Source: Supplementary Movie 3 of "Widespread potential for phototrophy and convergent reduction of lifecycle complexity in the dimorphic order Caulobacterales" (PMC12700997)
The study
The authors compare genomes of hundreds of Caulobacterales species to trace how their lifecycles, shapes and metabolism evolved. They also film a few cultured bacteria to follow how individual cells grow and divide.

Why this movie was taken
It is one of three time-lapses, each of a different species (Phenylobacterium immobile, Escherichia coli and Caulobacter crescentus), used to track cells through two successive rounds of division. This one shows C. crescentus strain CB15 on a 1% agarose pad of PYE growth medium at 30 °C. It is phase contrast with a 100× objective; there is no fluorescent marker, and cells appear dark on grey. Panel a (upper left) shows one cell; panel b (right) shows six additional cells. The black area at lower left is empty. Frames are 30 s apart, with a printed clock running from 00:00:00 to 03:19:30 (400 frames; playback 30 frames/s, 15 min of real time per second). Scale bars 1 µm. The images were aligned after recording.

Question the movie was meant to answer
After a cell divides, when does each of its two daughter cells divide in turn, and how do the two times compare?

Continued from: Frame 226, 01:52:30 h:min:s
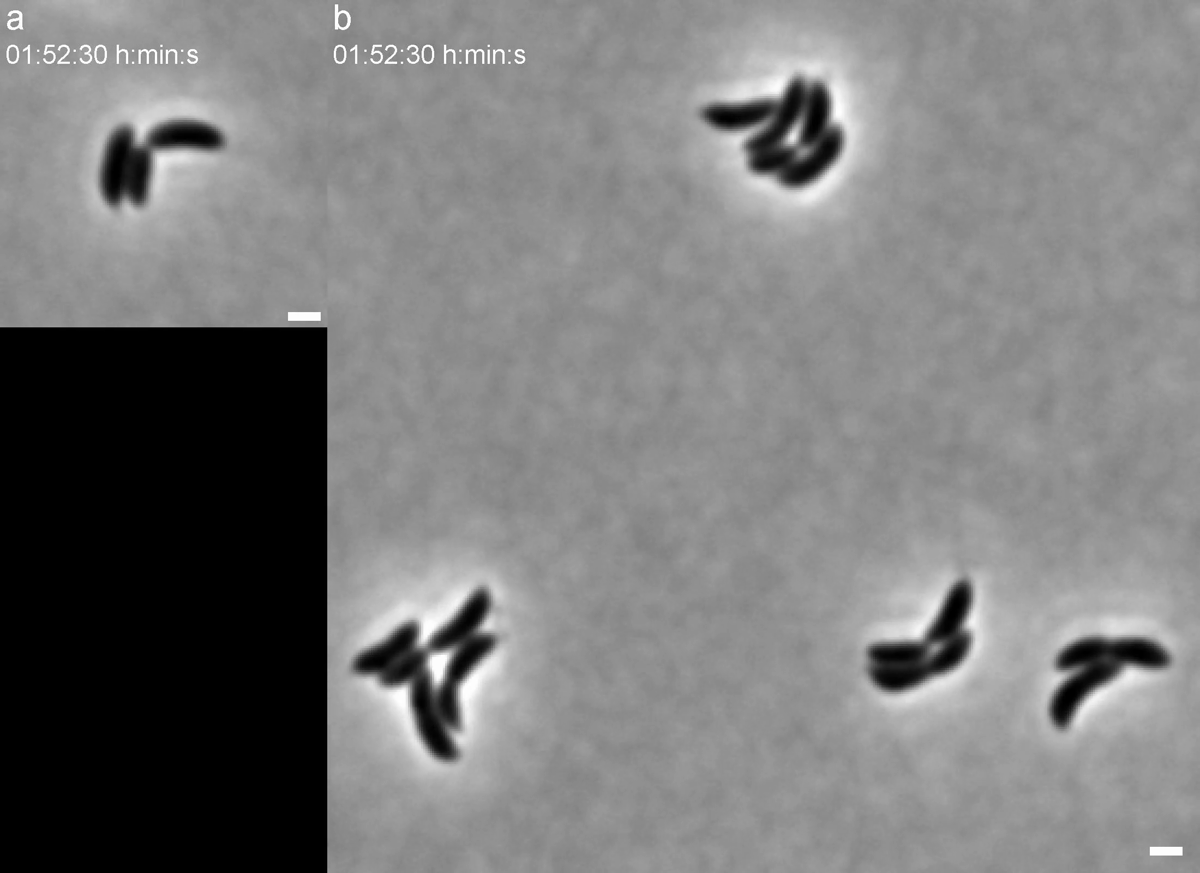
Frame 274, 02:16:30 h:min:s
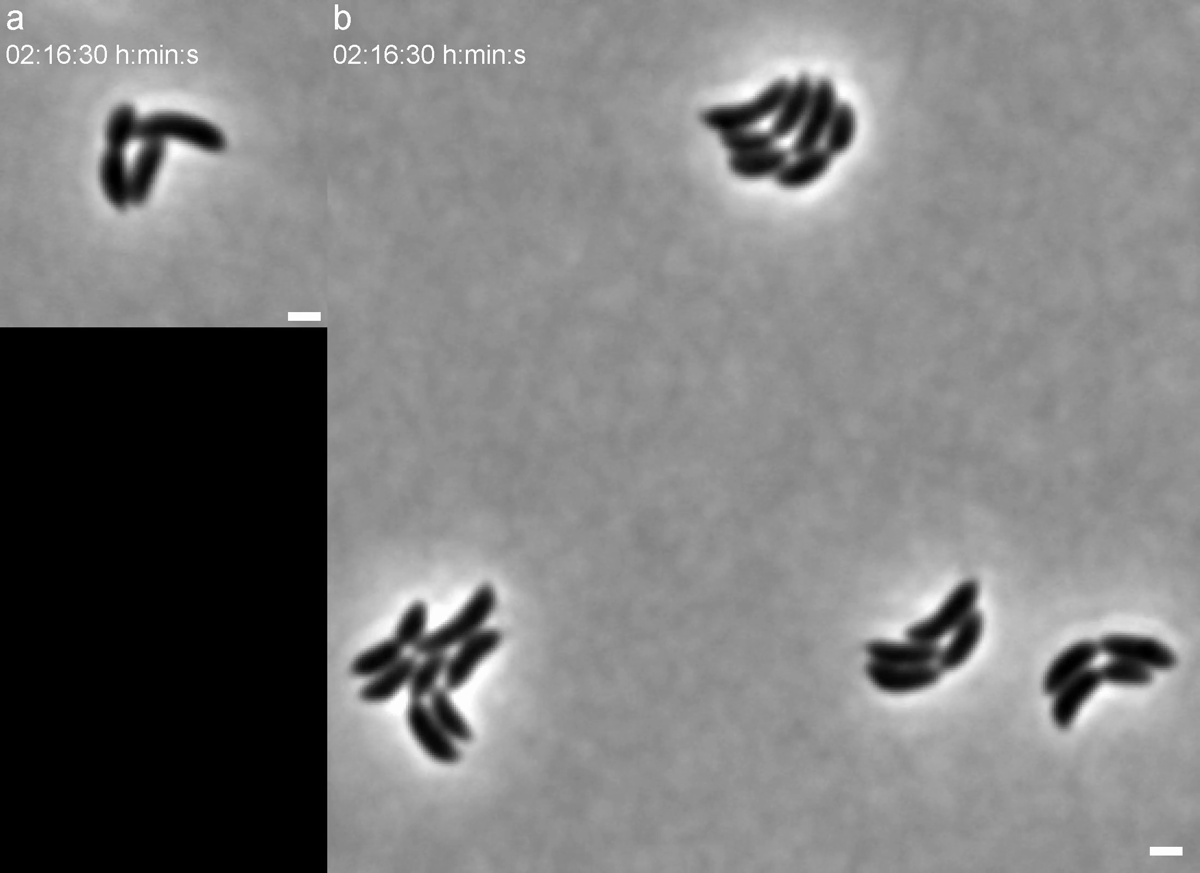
The later *Caulobacter* daughters now complete their own delayed cycles, and in every family the free-pole, swarmer-derived daughter is the second to divide. In panel a, the smaller sister forms a waist from about 120 min and hinges at about 132–136 min, some 35–39 min behind its larger sister at the same stage. Timed from an equally thin neck in the parent, that gives roughly 60–65 min for the larger daughter and about 100 for the smaller. The lone cell's longer daughter separates from its already deep waist, and its sister follows by 132–136 min, a lag of only about 16 min. In the lower pair's group, the two free-pole cells also waist and part, giving eight compartments; one trails its sister by about 36 min, the other by about 13.

The original swarmer daughter's halves draw apart with a pale gap by about 120–123 min. In the upper group, the long edge cell that bends by about 126–130 min is the swarmer sister of the daughter that divided there before 108 min, a lag near 32 min. The other founder's stalked-pole daughter parts over about 122–134 min.

The variable lags suggest that birth size adds to the CtrA-dependent replication delay; these swarmer-derived cells have probably differentiated and grown enough to assemble FtsZ rings.

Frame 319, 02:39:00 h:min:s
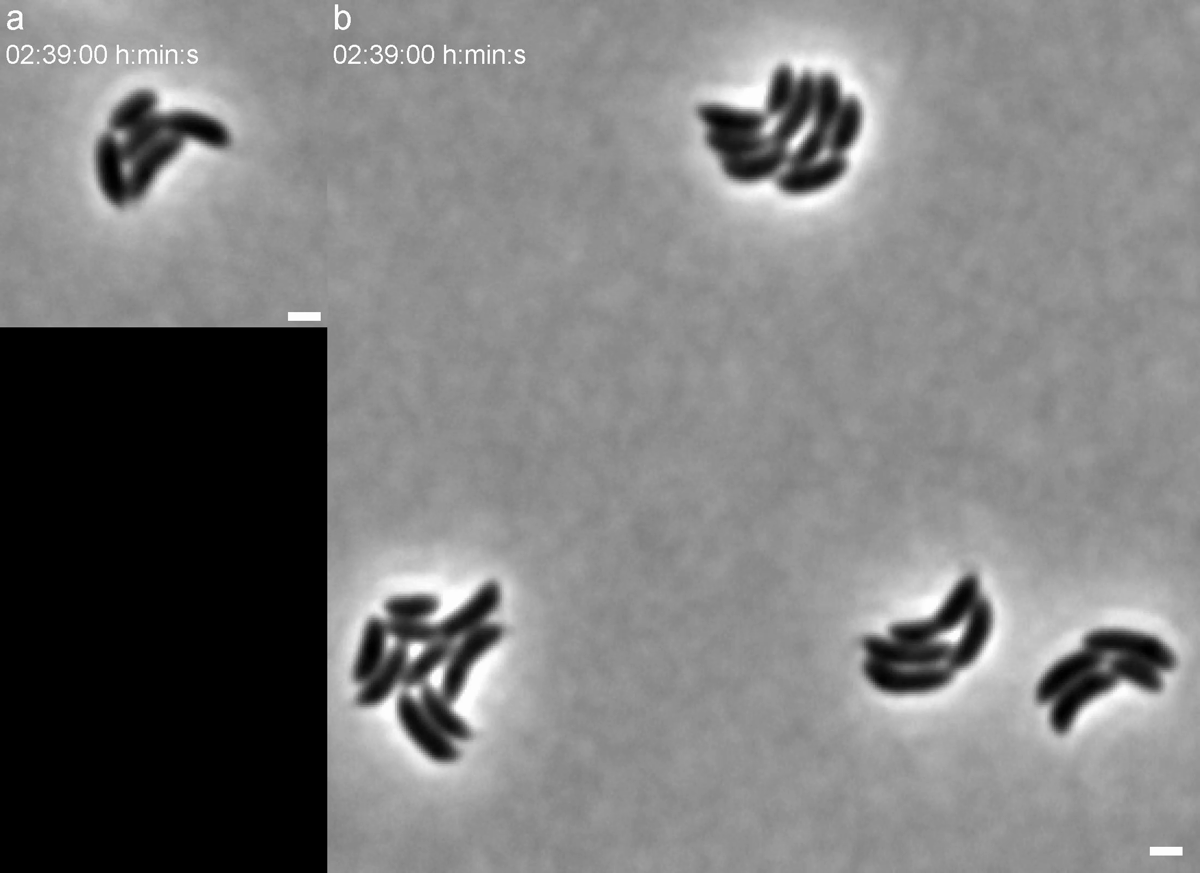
The stalked lineages now start a third round of division while most younger cells only grow. One long cell in panel a, one in the lower pair's group and one in the original predivisional cell's family each pinch and bend at the waist, most clearly by 155–159 min, though an envelope bridge may remain. Followed back, each is the stalked-pole product of an early-dividing stalked cell. In panel a that gives about 55–60 min since the previous division, close to the larger daughter's earlier cycle. In the upper group, the equivalent stalked-pole cell also pinches off a short piece by about 159 min, roughly 60 min after its last division. This fits a stalked cell repeatedly budding off swarmers with little or no G1 delay, as known from other work.

The second round also finishes here. In the upper group, the last undivided swarmer-derived daughter, the long cell at the group's open side, pinches from about 142 min; its waist opens near 150 min and one half swings upright. It divides some 20–25 min after its stalked sister. In the lower pair's group, a small cell swings away from its presumed sister after about 149 min, so that pair is probably released.

In the lone cell's family, two clearly visible cells lengthen by roughly 20–25% without a deep waist, so growth continues between divisions.

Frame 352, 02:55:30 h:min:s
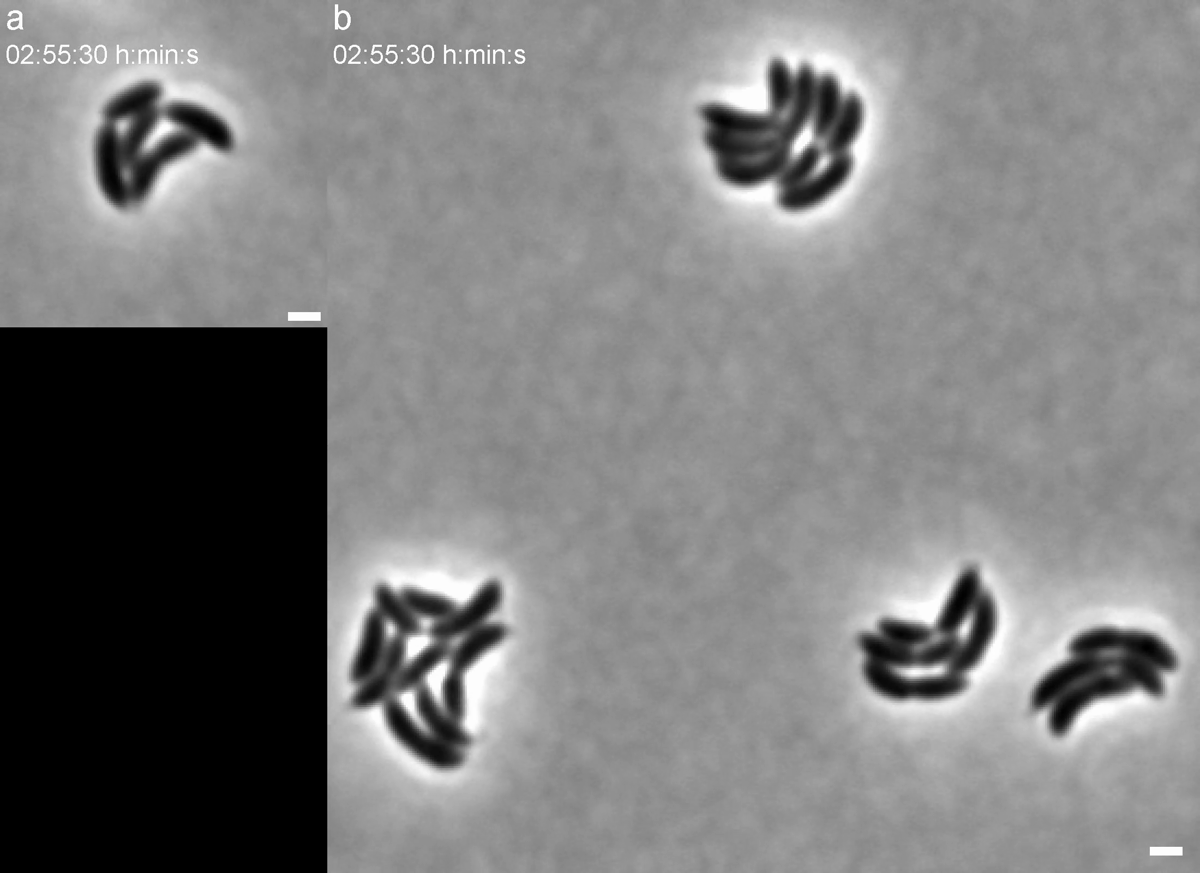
More *Caulobacter* cells move into the third round of division as slower lineages catch up. In the lone cell's family, the long outer cell, which had no deep waist at 159 min, now pinches and begins to bend into two halves. In the original predivisional cell's family, the outermost long cell forms a clear waist, mainly after 170 min, and the curved cell nested just inside it also breaks at its waist, at about 171–175 min. In the lower pair's group, a curved cell on the edge folds progressively at its waist, most sharply by 170–175 min. A last envelope bridge may remain in each.

The ancestry of these cells separates the two clocks. The lone-family outer cell and the lower group's edge cell are stalked-pole products and divide roughly 60 min after their last divisions; so does the original family's outermost cell, the old-pole half of the former swarmer, which has become a stalked cell itself. The nested cell is the swarmer born at about 84–90 min and takes about 85 min. A swarmer thus seems to pay its delay once, on differentiating.

In panel a, the inner curved cell starts to narrow after about 171 min, while its neighbours mainly lengthen. Two short cells in the lower group pivot between 164 and 167 min; one is the new half of the cell that pinched by 159 min, so that division is complete.

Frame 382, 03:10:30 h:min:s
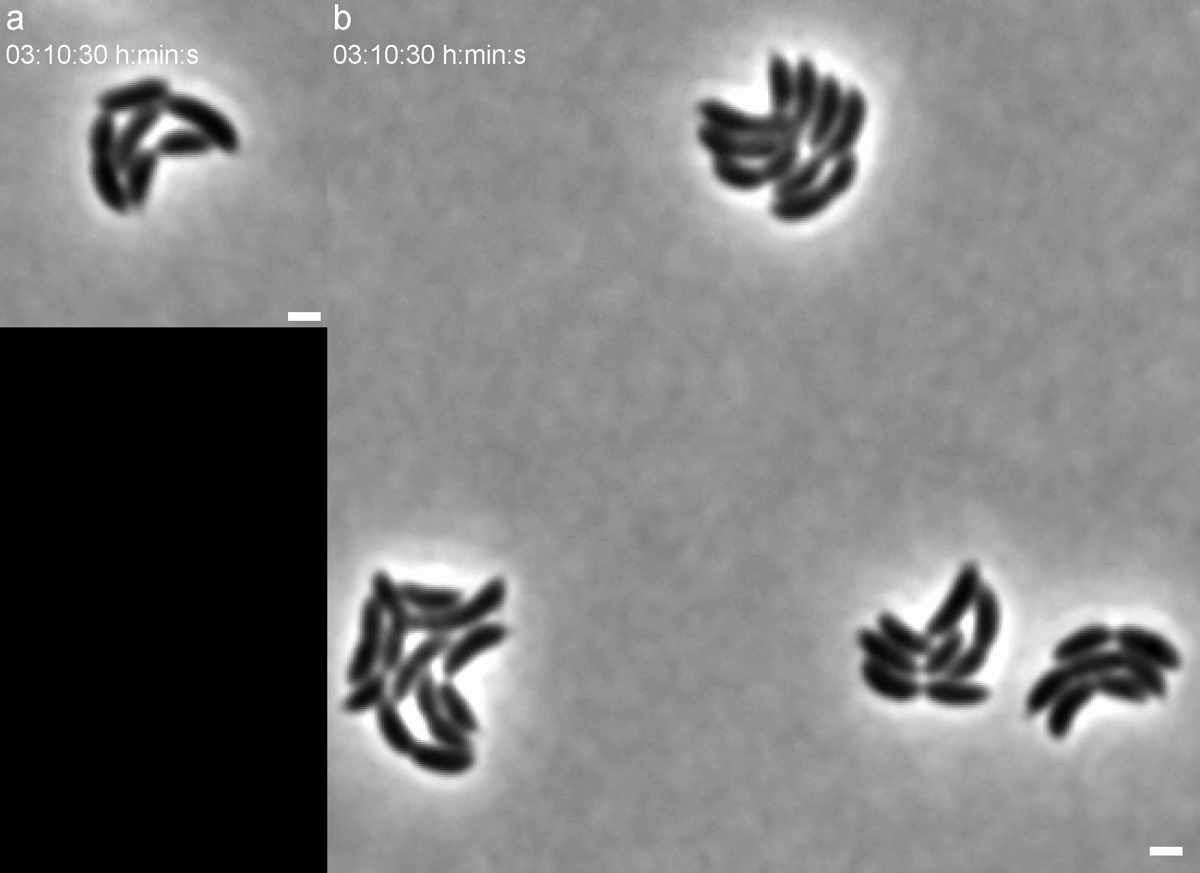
Both short-cycle stalked cells and slower swarmer-derived cells are now feeding the *Caulobacter* third round, so the moment of division alone no longer identifies the daughter type, although ancestry still does. In panel a, the inner curved cell bends at its waist from about 176 min and its halves are well apart by 186–190 min. It is the swarmer half released when the larger daughter divided at about 96–104 min, so its cycle is roughly 75–85 min, longer than the 55–60 min of its stalked sister.

In the lone cell's family, the innermost cell, the old-pole half of the former swarmer, bends open at its waist from about 184 min, only some 50–55 min after its birth, while a pale gap opens between the outer cell's halves. The former swarmer's line now keeps stalked-cell time.

Other waists resolve into separation. In the original predivisional cell's family, the nested cell's halves swing apart and the outermost cell's halves draw apart, probably pushed outward by growth. In the lower pair's group, the lower half of the folded edge cell swings away from about 183 min, and the group's longest edge cell now pinches and bends off-centre, so unequal division probably continues. The upper group mainly elongates; crowding makes any new waist there uncertain.

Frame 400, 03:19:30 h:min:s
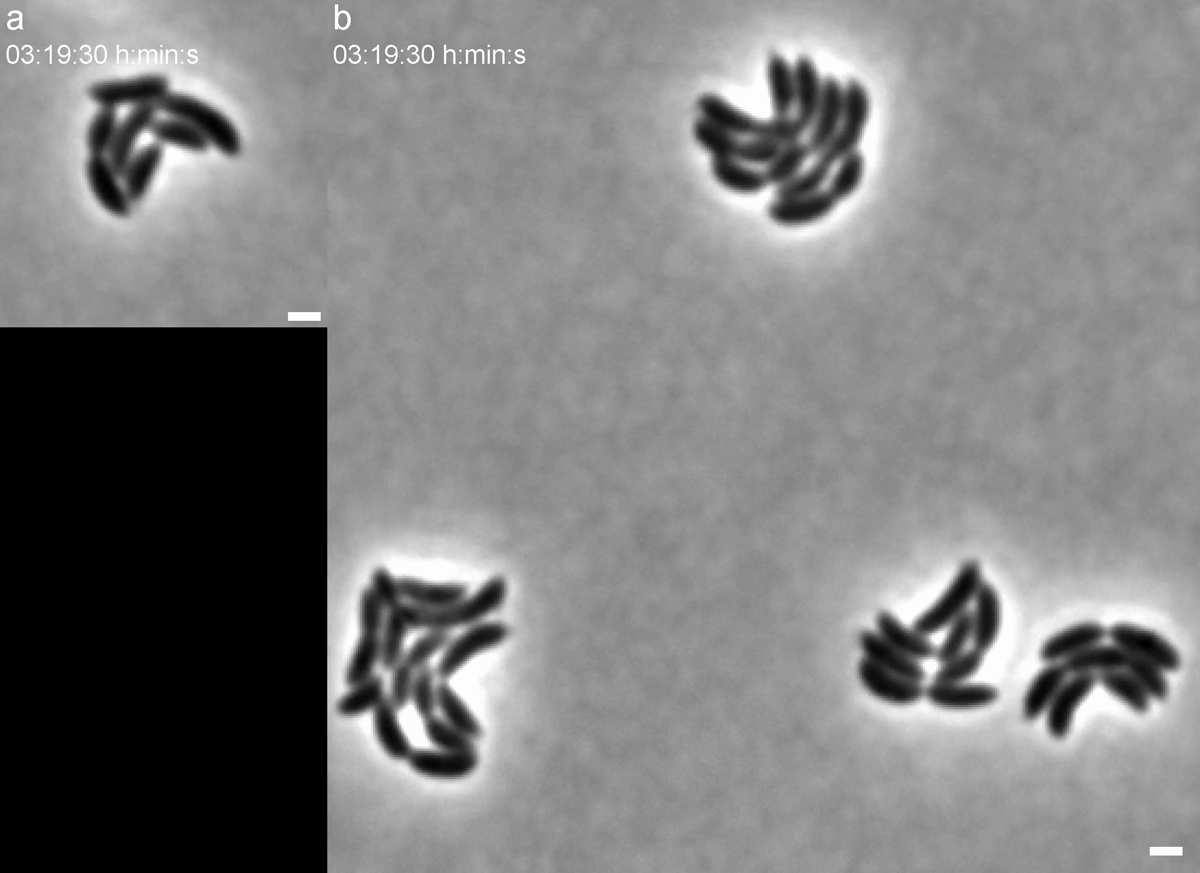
The *Caulobacter* families end the movie still dividing, with lineages overlapping in time because their delays have accumulated. In the original predivisional cell's family, the long curved edge cell, a swarmer half born at about 113 min, pinches and bends in two after about 188–195 min. In the lone cell's family, the innermost pair opens to a wide angle and the long arc beside it, a swarmer half born at about 115 min, narrows to a clear waist. Both give swarmer cycles of about 75–80 min. In panel a, the left-hand cell, the stalked-pole product of the former swarmer, divides into two distinct bodies only about 57 min after its birth, and a short cell slides alongside the outer curved cell, probably pushed by growth. The upper group's curved edge cell folds at a waist, a bowed cell nearer the centre breaks in two at about 192–196 min, and the lower group's off-centre pinch deepens. Last envelope bridges may persist.

The founders' daughters answer the question: in all seven pairs the stalked-pole daughter divides first, and its swarmer sister reaches the same stage 13–39 min later, 27 min on average. That lag fits CtrA-delayed replication plus a smaller birth size and, in some pairs, slower growth, although phase contrast cannot separate these causes.

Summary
*Caulobacter* divides into unequal daughters. In other work, the stalked daughter soon restarts DNA replication, while CtrA blocks it in the swarmer until differentiation. Here, seven cells grow into five microcolonies. At 0 min one cell is already deeply constricted; its neck pales almost to background by about 26 min, and the halves slip apart mainly after 41 min. The other cells constrict mostly at about 24–50 min, often off-centre, and part or hinge at about 38–62 min. Daughters of both types enlarge at once, so any replication block does not stop growth; in two of the three measurable pairs the swarmer grows more slowly.

Second-round divisions begin with the stalked daughter of the first divider (waist from 71 min, sharply bent by 87), followed by the stalked-pole daughters elsewhere (about 95–125 min). Their sisters follow at about 110–150 min. A third round starts near 155 min and continues to the end.

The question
In all seven founder pairs the stalked-pole daughter divides first. Compared at the same thinness of the neck, the swarmer sister follows 13–39 min later, 27 min on average: 39 in panel a, 29 in the original pair, 16 in the lone cell's, 36 and 13 in the lower group, and 32 and about 24 in the upper group. From thin neck to thin neck, stalked daughters take about 64–79 min and swarmers about 87–108; in panel a it is about 64 and 103 (necks thin at 36, 100 and 139 min). The rule carries into the third round, where traceable stalked products take about 50–72 min and swarmer products about 75–85, including stalked products of former swarmers, which keep the short cycle.

Identity is inferred from which half keeps the founder's stalked pole. Neck thinning precedes release, neighbours' shadows blur necks by several minutes, and crowding makes the upper group's times least certain. In the companion *E. coli* time-lapse, the panel a sisters divide within about 5 min of each other, although another family there is less synchronous.

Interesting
One founder of the upper pair comes apart within a single 30 s frame (45.5–46 min), its stalked half springing sideways, whereas the original cell's halves stay end to end for some 15 min after their neck pales. Sudden failure of a strained envelope link, perhaps helped by holdfast or agarose, could explain the first; sealed or already separated daughters held in contact, the second. The observations are secure, the explanations guesses. A diffusible cytoplasmic protein, photobleached, and a membrane dye would time sealing and release.

The original stalked cell's stalk stays faintly visible to about 115 min before halos and crowding hide it, and faint short threads appear at the free old poles of two swarmer-derived cells some 50–80 min after birth (about 135–165 min in the original family and 165–180 in the lower group). They may be new stalks formed after differentiation; debris or focus change is possible and confidence is low. Membrane staining or electron microscopy would test this.

Many sisters fold at the waist and pack side by side, forming nested arcs, as in the lone cell's family. Curvature, polar adhesion and agarose confinement could each contribute. The packing is clear; its cause is a guess. Comparing crescentin-less and holdfast-less mutants would help separate them.

